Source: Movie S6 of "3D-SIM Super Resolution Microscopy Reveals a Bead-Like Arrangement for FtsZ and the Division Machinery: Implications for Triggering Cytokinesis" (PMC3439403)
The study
The authors use 3D structured illumination microscopy (3D-SIM), a super resolution fluorescence method, to study how the division protein FtsZ is arranged in the Z ring at the division site of two bacteria, rod-shaped Bacillus subtilis and spherical Staphylococcus aureus.

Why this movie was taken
It is the live time-lapse of Z rings in S. aureus, where rings lie in many orientations. Cells carry a plasmid making FtsZ-GFP (green), induced with 0.05 mM IPTG, alongside their native FtsZ. There is no membrane or DNA marker. Single panel, fast 3D-SIM (OMX Blaze). The caption names strain SA98 (SH1000 background), but the text citing this movie describes RN4220 cells (SA89), so the strain is unsure. One image every 10 s; the text gives 50 s in total, the caption 1 min. The printed clock runs only from 0 to 5 s over the six frames, so it appears to count frames rather than real time. Scale bar 0.5 µm. The coloured bar at lower right is a time scale, not a signal.

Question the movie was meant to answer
How is FtsZ-GFP distributed around the Z ring in live S. aureus cells, and does that distribution change or stay the same over tens of seconds?

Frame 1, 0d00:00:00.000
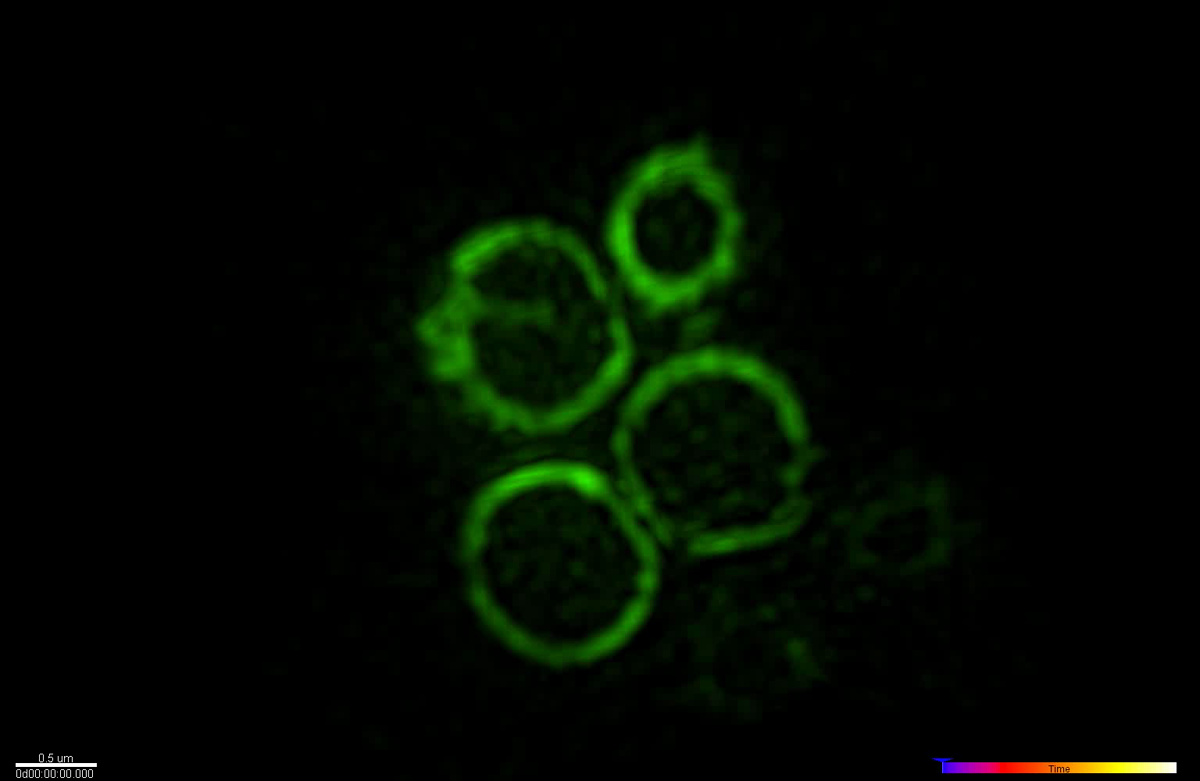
Each of these Staphylococcus aureus cells is organising division around a Z ring, a band of FtsZ beneath the membrane at the future septum. FtsZ is a tubulin-like GTPase. It assembles into short, dynamic filaments that are tethered to the membrane by partner proteins and recruit the machinery that builds the cross-wall. In E. coli, ring subunits exchange with the cytoplasm with a half-time of about 10–30 s (PMC2432035), so a ring can persist while its parts are replaced. FtsZ-GFP, made alongside native FtsZ, reports where this polymer lies, and images 10 s apart will test whether its arrangement shifts.

Four cells show rings nearly face-on, so their whole circumference can be read. Three rings are about 1.1–1.2 µm across the middle of the band, which suggests little or no constriction, though no membrane marker shows the cell edge. The fourth is only about 0.7 µm across, with a band no thicker than that of the most uneven ring. It is probably constricting, though a smaller cell or tilt could also explain it. FtsZ is unevenly distributed: one ring carries a broad clump with a faint strand reaching inward, perhaps polymer outside the ring plane, the lowest ring has a dense arc on the side facing that cell, and the ring beside it thins or nearly breaks in places. Dark ring centres fit FtsZ held at the membrane rather than filling the division plane.

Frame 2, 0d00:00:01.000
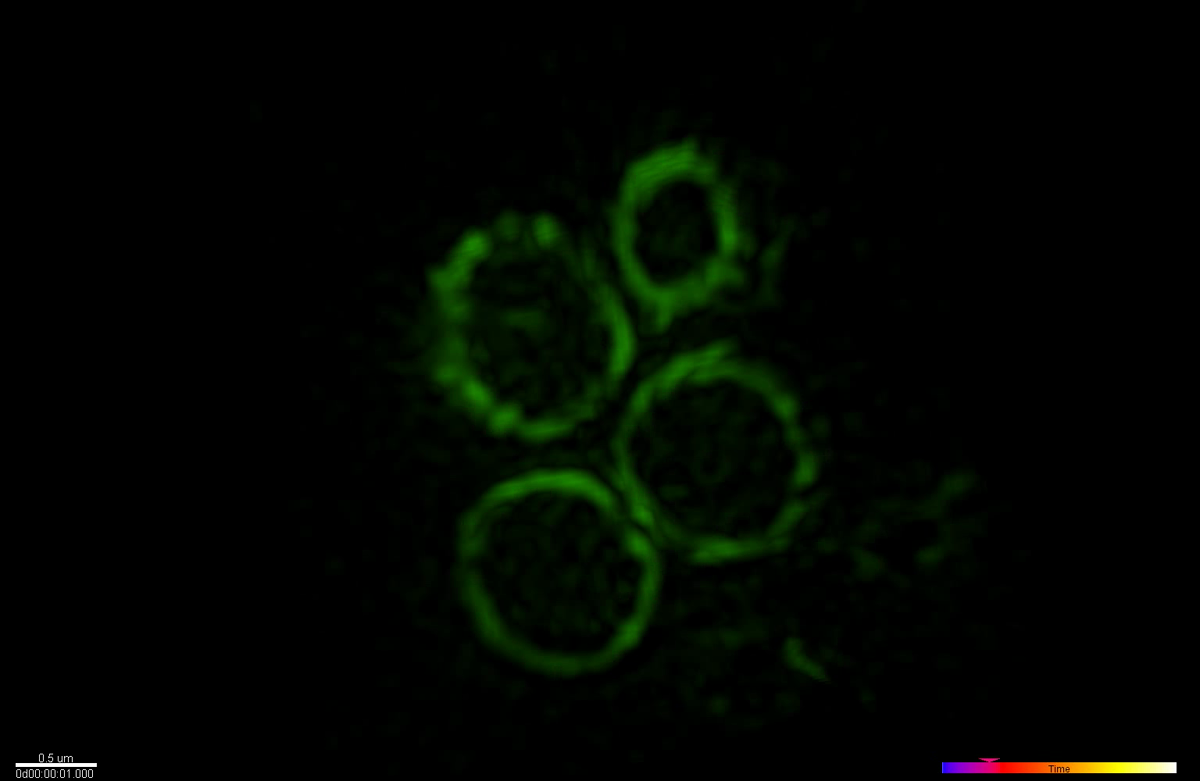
FtsZ appears to be redistributing within the rings over about 10 s while the rings keep their diameter to within about 3%. The clearest case is the ring that carried the broad clump: its smooth upper arc is now separate beads with gaps between them, the clump has given way to a beaded arc along the same side, and the inward strand is reduced to a faint streak no longer joined to the rim. In its neighbour, the break next to the lowest cell is now bridged by a thin band, though FtsZ there stays sparse, while the upper arc has become thinner and looks split. The lowest ring keeps its dense arc but loses the brightest spot.

Such fast remodelling fits filaments losing and regaining subunits through GTP hydrolysis and exchange, or treadmilling along the membrane, though beads alone cannot separate these. Steady diameters are expected, since constriction takes minutes. All four rings dim together, by 30–39%, which points to bleaching or a weaker image rather than FtsZ leaving particular rings. The weaker signal or slight tilt could exaggerate the beading, but the change in pattern is not a uniform fade.

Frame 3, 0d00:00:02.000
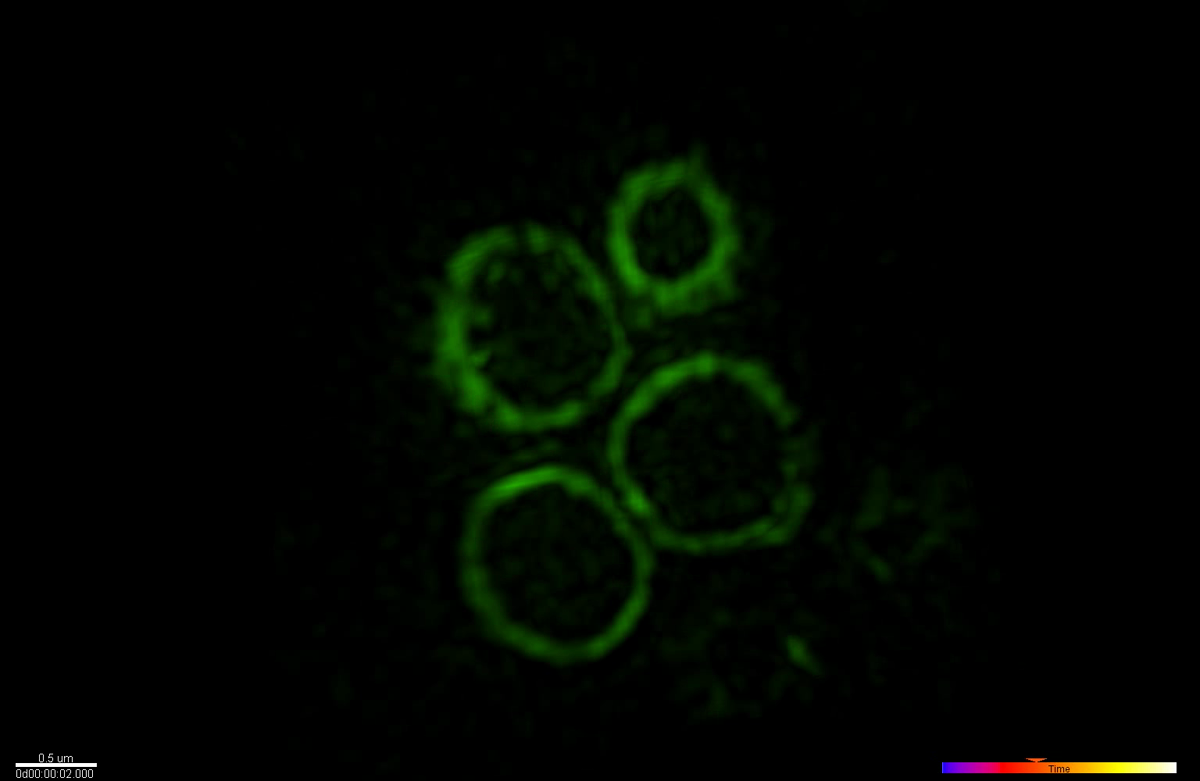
FtsZ keeps rearranging around stable rings, and the beaded state turns out to be temporary. In the ring that had broken into beads, the upper beads have given way to a nearly continuous arc with one narrow gap, while its opposite side, facing the neighbouring rings, has become thinner. Its dense side is now broad, with short inward spurs, perhaps filaments lying out of the ring plane. In the adjacent cell the split upper arc is now a single band, but FtsZ has become sparse on the outer side. The lowest ring keeps its dense arc, shortened at the end nearest the adjacent cell.

Gaps closing in one place as others open suggest a ring built from filament patches that assemble and disassemble locally. Total signal barely changes in this interval, so the smoothing weakens the idea that fading caused the beading, though focus or tilt could contribute, as probably in the smallest ring's rounder outline. FtsZ treadmills at a median of about 28 nm/s in mature B. subtilis rings (PMC8079713), and in S. aureus roughly four times as fast as the synthase FtsW, which moves at 15–16 nm/s at 37 °C (PMC10994846). Patches could therefore travel some 0.3–0.6 µm between images, too far to trace direction here.

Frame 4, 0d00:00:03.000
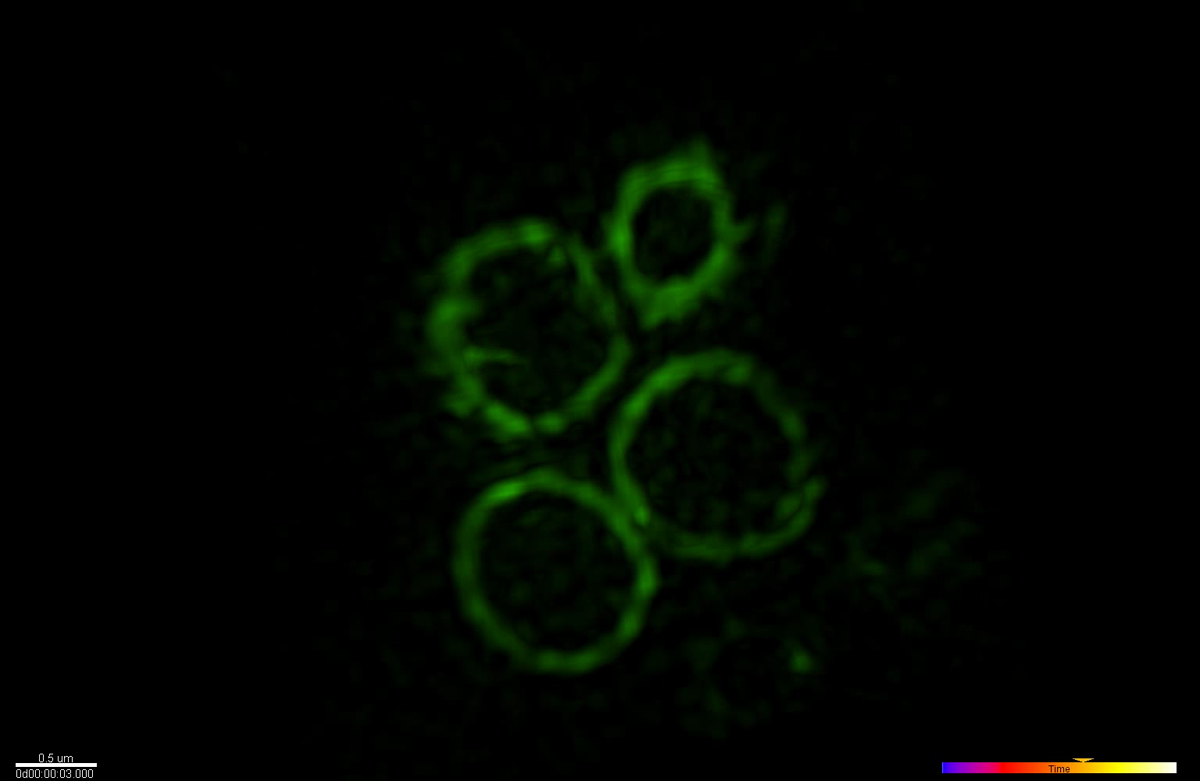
FtsZ is still being redistributed around rings that stay in place, and now even the steadiest ring takes part. In the lowest cell, the long dense arc has shrunk to a short patch, while the side touching its neighbour has gained FtsZ. The two rims partly overlap at the contact, but the gain extends beyond it. That neighbour has partly refilled its sparse outer side, yet its adjoining upper arc has thinned and a loose end now projects from the rim. In the beaded ring, the upper gap has closed but new breaks lie further round and at the bottom. Its thinned side has regained FtsZ only toward the adjacent ring; the sparsest point persists.

Gains and losses within one ring fit local filament turnover better than uniform fading, although tilt or movement during acquisition could alter apparent density. From the dense side of the beaded ring, a strand about 0.3 µm long now reaches inward, probably a filament bundle outside the ring plane rather than an ingrowing septum. The smallest ring has become more angular, but its opening has not narrowed, so constriction remains unproven.

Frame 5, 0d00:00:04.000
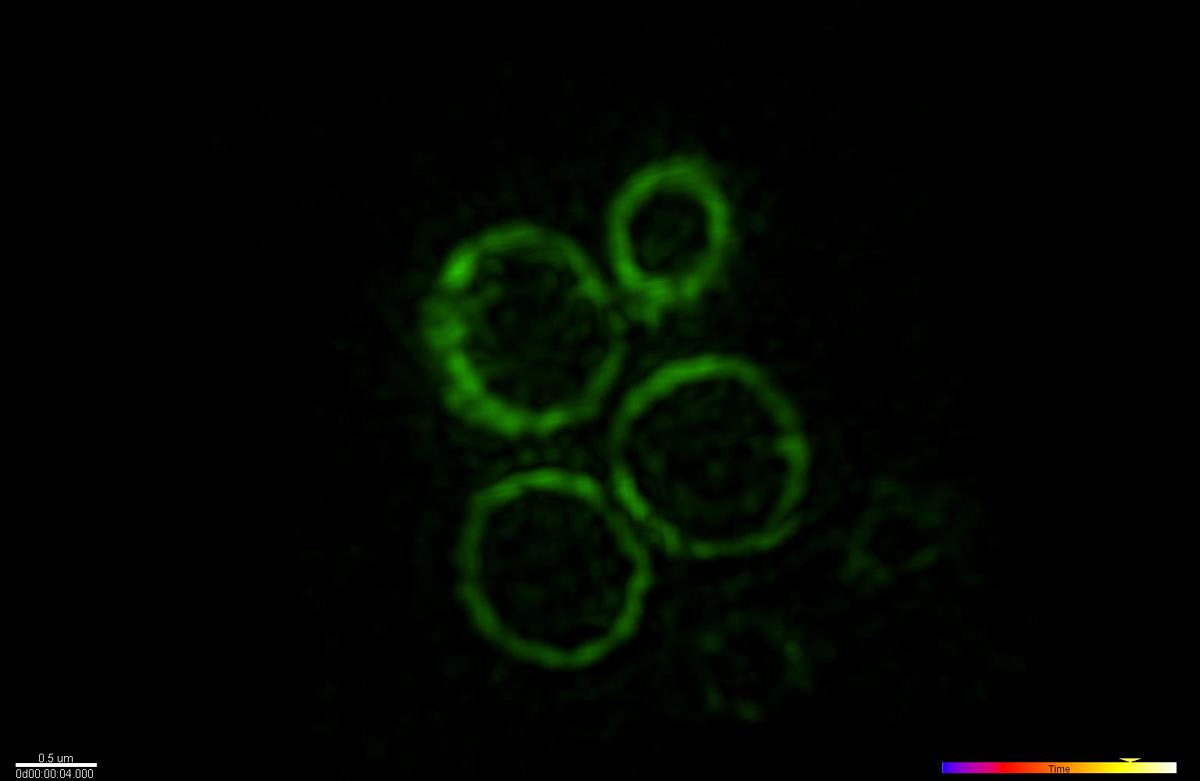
FtsZ keeps redistributing within rings of nearly constant size, and the structures that left the rim prove short-lived. In the ring with the dense side, the inward strand is gone after about 10 s. That argues against an ingrowing septum, though FtsZ-GFP does not report the wall itself, and fits a filament bundle that disassembled, rejoined the ring or left the focal plane; a reconstruction artefact is also possible. This ring's upper arc is continuous again with a new dense patch at its shoulder, while FtsZ remains sparse on the side between the smallest and adjacent rings.

In the adjacent cell, the loose end no longer projects, the upper arc has thickened and the sparse outer side has refilled, with a small inward spur on it. The lowest ring has regained a longer upper arc and lost FtsZ beside its neighbour, reversing the last change. Such reversals suggest continual local turnover rather than steady maturation. Signal also rises, by nearly 30% in the ring with the dense side and little or not at all in the others. Bleaching cannot do this, so focus or image reconstruction probably contributes alongside any FtsZ gain. The smallest ring is rounder without a clearly narrower opening, so its angular outline was not lasting constriction.

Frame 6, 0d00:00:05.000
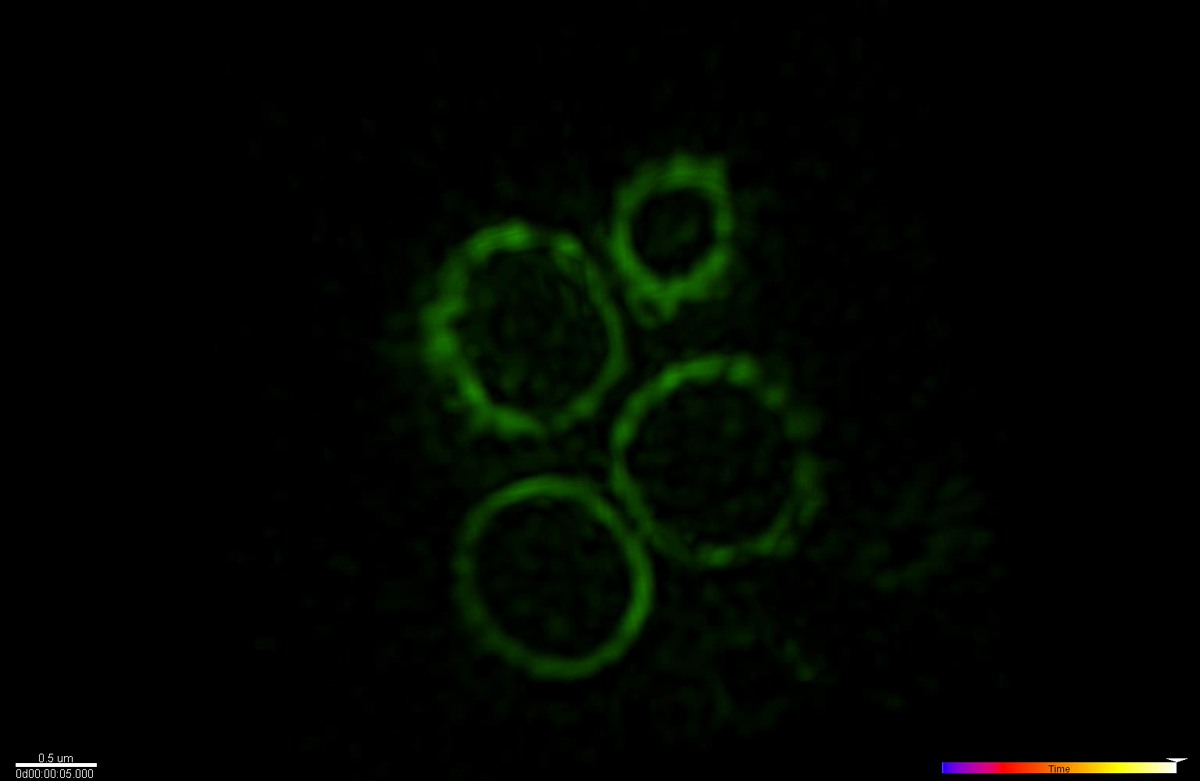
FtsZ ends the series as it began, unevenly arranged around rings of almost unchanged diameter, with many of its beads and gaps in new places. In the ring with the dense side, the shoulder patch has faded, a patch now sits at the top beside a new break, and the sparse side between the smallest and adjacent rings has partly refilled. The adjacent ring goes the other way: its smooth upper arc has become beads, and its outer side is broken and fainter. The lowest ring has regained FtsZ beside and beyond its neighbour and is now the smoothest it has been, although one flank still holds about twice as much FtsZ as the opposite side. It dims about as much as the ring that beads, so beading is not simply a result of fading signal, though local tilt or focus could contribute.

Over about 50 s, this fits rings made of patches that continually exchange subunits or treadmill, while membrane anchoring probably keeps the division site fixed. The broad dense sides largely persist beneath these changes. The smallest ring is about 0.7 µm across throughout, with no progressive narrowing of its opening, so constriction is not detected in this time. A small loop outside its rim may be out-of-plane polymer or a reconstruction artefact.

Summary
FtsZ builds the division ring of each S. aureus cell from filaments tethered beneath the membrane, marking where the cross-wall will form. In E. coli its subunits exchange with a half-time of about 10–30 s (PMC2432035), so a ring can outlast its parts. Three cells here keep wide rings, about 1.1–1.2 µm across, while FtsZ-GFP shifts around them. From 0 to 10 s (clock 0 to 1), one ring's smooth upper arc becomes beads and a thin band bridges a break in its neighbour. By 20 s the beads have largely merged. At 30 s the lowest ring's long dense arc has shortened to a patch, and an inward strand appears in the formerly beaded ring. The strand is gone at 40 s. At 50 s the neighbour is beaded while the lowest ring is smooth but still denser on one flank. The fourth ring, about 0.7 µm across, changes outline without measurable constriction. This fits local filament turnover or treadmilling within an anchored ring, with diameter changing too slowly to register in under a minute.

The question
FtsZ-GFP is unevenly distributed around the ring, as dense arcs, beads and thin or broken stretches, and this pattern changes within 10 s while each ring's diameter stays within about 4% of its mean. The movie answers this clearly for uneven distribution and partly for how it changes. Clock 0 to 1 shows an arc becoming beads; clock 3 to 4 shows a strand vanishing and arcs rebuilding; clock 4 to 5 shows one ring beading while another, dimming as much, becomes smoother, which overall bleaching cannot explain. In the three wide rings, the pattern does not become steadily less alike with time: fine detail fluctuates over a broad unevenness that persists. Some of the fluctuation may come from imaging. Signal drops by over 30% in the first interval and later partly rises, cell spacing varies by a few percent between images, and the faint out-of-plane cells switch between ring-like and streaky. The study's conventional deconvolved time-lapse of S. aureus also shows patches changing every 10 s, so SIM reconstruction alone is unlikely to explain it. Ten-second sampling cannot separate subunit exchange from treadmilling.

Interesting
Each wide ring keeps a favoured dense side. One has a broad dense side facing away from its neighbours, the adjacent ring is about 1.4–1.5 times its mean density on the side toward that cell and the smallest ring, and the lowest ring is densest along its upper arc until it weakens. FtsZ may favour persistent assembly sites, or the rings may be tilted. I am moderately sure the asymmetry persists, less so of its cause. Full 3D stacks with a membrane marker and labelled anchors such as FtsA or EzrA would test this.

In the ring with the broad dense side, a strand reaches inward at 0 s and leaves a faint detached streak at 10 s; another appears at a different place at 30 s. They may be filament bundles leaving the ring or lying along membrane outside its plane. Confidence is low, since artefacts are possible. Faster volumetric imaging and single-molecule tracking could decide.

The lowest ring is slightly smoother than the other two wide rings, and the smallest has the least uneven band, about 0.15 µm wide against 0.12–0.14 µm in the lowest and adjacent rings. The ring with the dense side is as thick, so thickness does not simply track diameter. Ring organisation may vary with division stage, but these differences are near the resolution limit and rest on four cells; following rings through constriction with a septal-wall label, and comparing FtsZ-GFP levels, would test it.

